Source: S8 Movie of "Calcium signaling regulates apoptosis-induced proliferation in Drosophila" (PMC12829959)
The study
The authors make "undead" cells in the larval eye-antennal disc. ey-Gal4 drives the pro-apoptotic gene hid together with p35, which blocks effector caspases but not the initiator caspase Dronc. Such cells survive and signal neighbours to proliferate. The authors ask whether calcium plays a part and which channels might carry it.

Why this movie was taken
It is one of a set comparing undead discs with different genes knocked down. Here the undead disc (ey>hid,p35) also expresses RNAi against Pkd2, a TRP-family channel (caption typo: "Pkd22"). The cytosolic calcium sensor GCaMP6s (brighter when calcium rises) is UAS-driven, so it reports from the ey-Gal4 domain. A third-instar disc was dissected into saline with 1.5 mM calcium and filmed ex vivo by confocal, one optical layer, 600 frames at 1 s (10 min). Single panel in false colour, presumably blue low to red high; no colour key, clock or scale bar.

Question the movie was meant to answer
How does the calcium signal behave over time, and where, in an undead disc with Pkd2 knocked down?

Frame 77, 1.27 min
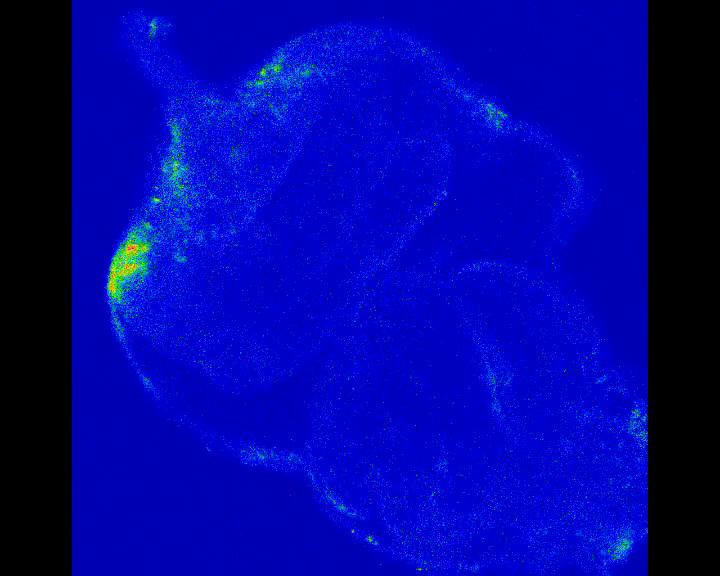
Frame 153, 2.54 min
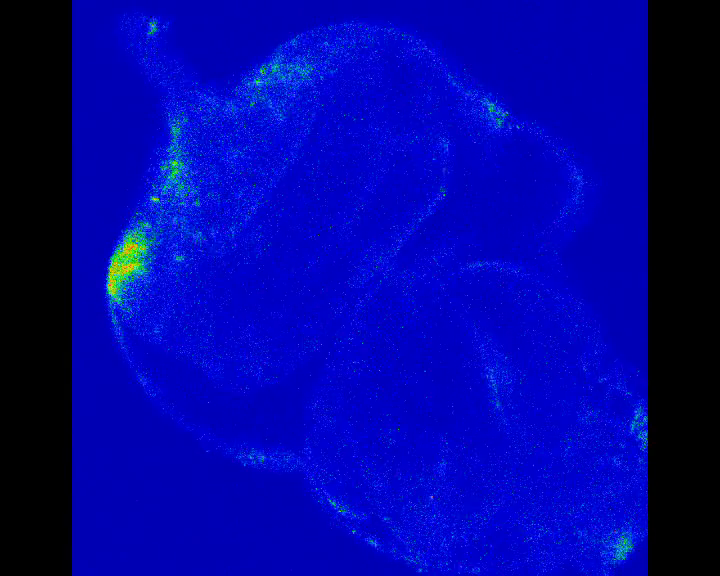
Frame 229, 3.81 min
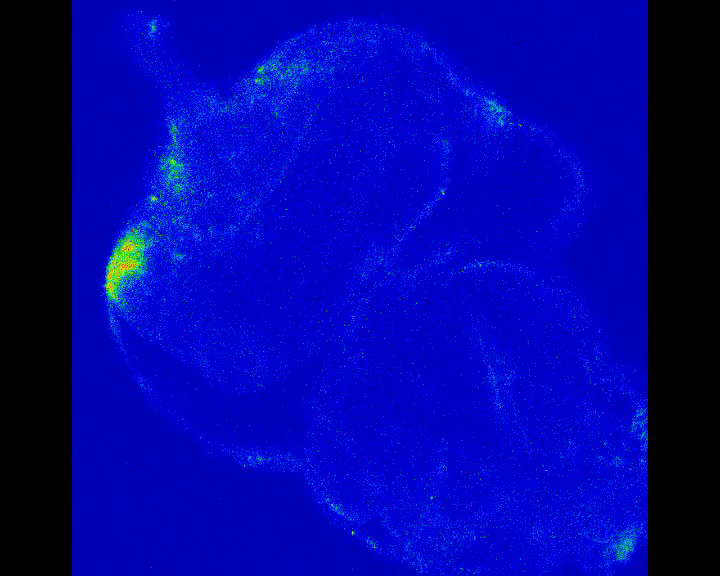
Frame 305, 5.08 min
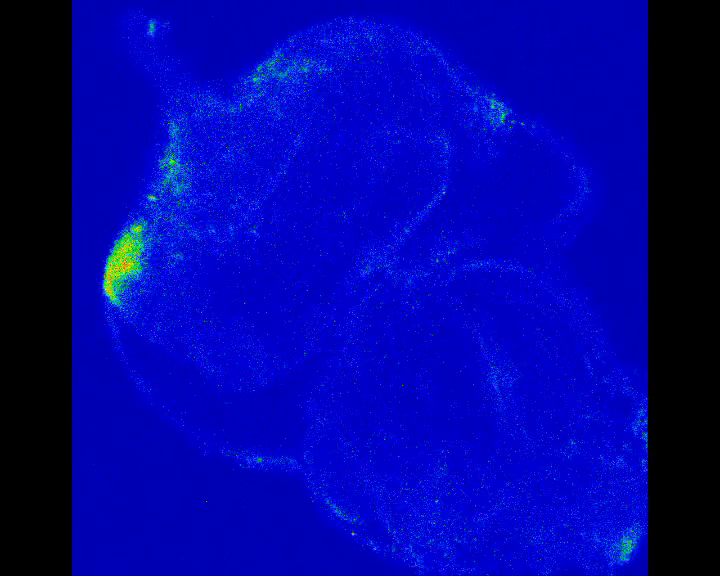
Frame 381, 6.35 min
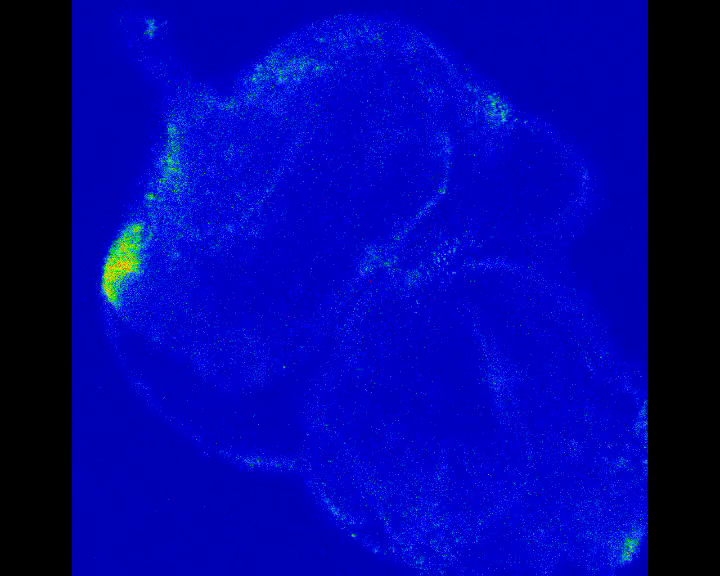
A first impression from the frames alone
One few-cell group fires repeatedly in short pulses that never leave the group. Notes: the same group pulses at about 0.6, 2.6, 3.1, 4.0, 6.2 and 9.8 min, 5 to 8 s each, with irregular gaps from about half a minute to more than three minutes. The pulses cluster between 2.6 and 4.0 min. The group spans several cells and rises together, yet the adjacent bright patch is not recruited. Inference: this may be an excitable, internally coupled unit at an expression or tissue boundary, where gap junctions or IP3 supply end. Its persistence under Pkd2 RNAi points to another calcium source or to incomplete knockdown. The movement explanation is weak because each pulse is fast and reverses in place.

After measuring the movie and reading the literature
Small repeating calcium pulses despite Pkd2 knockdown
In one fly eye disc with Pkd2 knocked down, a small zone at the disc edge brightened briefly five times in ten minutes and a sixth, spreading, event followed nearby; the single ordinary control disc examined also had repeating local pulses beside its matching bright patch, so such pulses need not come from undead cells.

What caused these pulses cannot be settled from this movie: there is no membrane marker, no reference colour, no second Pkd2 disc and no measure of the knockdown. What can be said is narrower.

In one undead eye disc with Pkd2 knocked down, a small zone at the stalk-facing end of the bright margin patch brightens by 29-54% at frames 36, 158, 187, 240 and 373, for about 7-11 s each, with no matching downward excursions. The first reader's times are right for these five of six events. The rest of the bright patch does not follow them.

The reader's 'same group that never leaves' does not hold. Three of six events peak at one position; two peak about 5 px away, which may be a neighbouring cell or imperfect alignment; the sixth, near frame 588, is about twice as large, only partly overlaps, and moves outward over several seconds. A blind detector put only four of the six in one site, and the location test was barely above its highest null. 'Several cells' is also unshown: on an inferred scale the footprint is 5-6 um, which one cell could fill. An internally coupled unit is therefore untested, and the spread counts against a sealed one.

The useful comparison is the ey-Gal4 control, with no hid, p35 or RNAi. That single disc has one convincing repeating spot, beside its matching bright patch, pulsing about three times, and several one-off local events. Its pulses are later and partly slower. It shows that local pulses do not require undead cells, but one disc cannot exclude that those in the Pkd2 disc are leftover undead flashes: the undead and mock-RNAi discs had many more events, partly from motion. Discs with Dronc or RyR knocked down had almost none, but only 12 and 30 of 60 planted pulses were recovered there, so that absence says little.

The paper reports flashes of seconds in undead discs and says Pkd2 RNAi suppresses them; six of seven discs are plotted at zero and one at one (Fig 3T). The movie's five pulses are more than any plotted disc, but which disc it is, and whether the authors would count such small events, is unknown. Averaged over the disc, the signal around these pulses is below 0.5% and larger peaks arise elsewhere, so one trace per disc could hide them.

Local spikes confined to neighbouring disc cells are already published (PMC5317010). What is left as new is one more instance, in an eye disc. It is a modest caution about small flashes, not evidence for a new mechanism.

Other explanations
(1) Residual undead (Dronc-driven) flashes through incomplete knockdown or another channel: about 27%. For: undead discs S3/S4 show most events, Dronc RNAi 2. Against: the no-hid control also pulses. The Dronc disc was too dim to decide (12/60 planted pulses found).
(2) An internally coupled unit sealed from neighbours by lack of gap junctions or IP3 (the reader's idea): about 5%. For: right and middle parts rise within a frame in pulses 1-5. Against: may be one cell; peaks fall in two positions about 5 px apart; event 588 spreads outward. Not tested.
(3) Movement, focus or display artefact: about 8%. For: 10 px drift, a reshaping patch, 5 px position differences, a small ring rise at three pulses, no reference channel. Against: no negative dips, fast rise, slower decay, rest of patch flat in pulses 1-5, no repeated frames.

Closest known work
PMC5317010 (opened; matched passages): nearest. Drosophila imaginal discs show calcium spikes confined to local domains of neighbouring cells; in vivo spikes travel a short way outward. Same: local spikes and one short spread. Left as new: an eye-disc margin zone repeating within 10 min in an undead Pkd2 RNAi disc, n = 1 disc.
PMC8601605 (opened): single-cell spikes and small transients in wing discs, modelled with 'initiator' cells. Same: recurrent firing of isolated cells. Differs: wing pouch, IP3R model.
PMC4980486 (opened by word search, no match; abstract): slow long-range IP3R waves in stressed wing discs. Differs in range and speed.
PMC3629559 (not opened; abstract): wound calcium flash activates DUOX in embryo.
PMC12829959 (source, opened): flashes in undead discs, counted as nearly absent with Pkd2 RNAi.

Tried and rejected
Other locations, (270,83) and (180,190): did not match the stated times. Duplicate or paired frames: not found. Drift or focus as sole cause: the rest of the patch does not follow pulses 1-5. First all-movie detector gave no output; replaced. Absence in Dronc and RyR discs: planted-pulse test shows it is weak. Event totals are not used as genotype effects: one disc each, different brightness, motion in S3/S4. My first draft said the repeat held in 3 of 5 movies and that the footprints were one place; both are narrowed here, because S3/S4 sites were not inspected and the peaks fall in two positions.

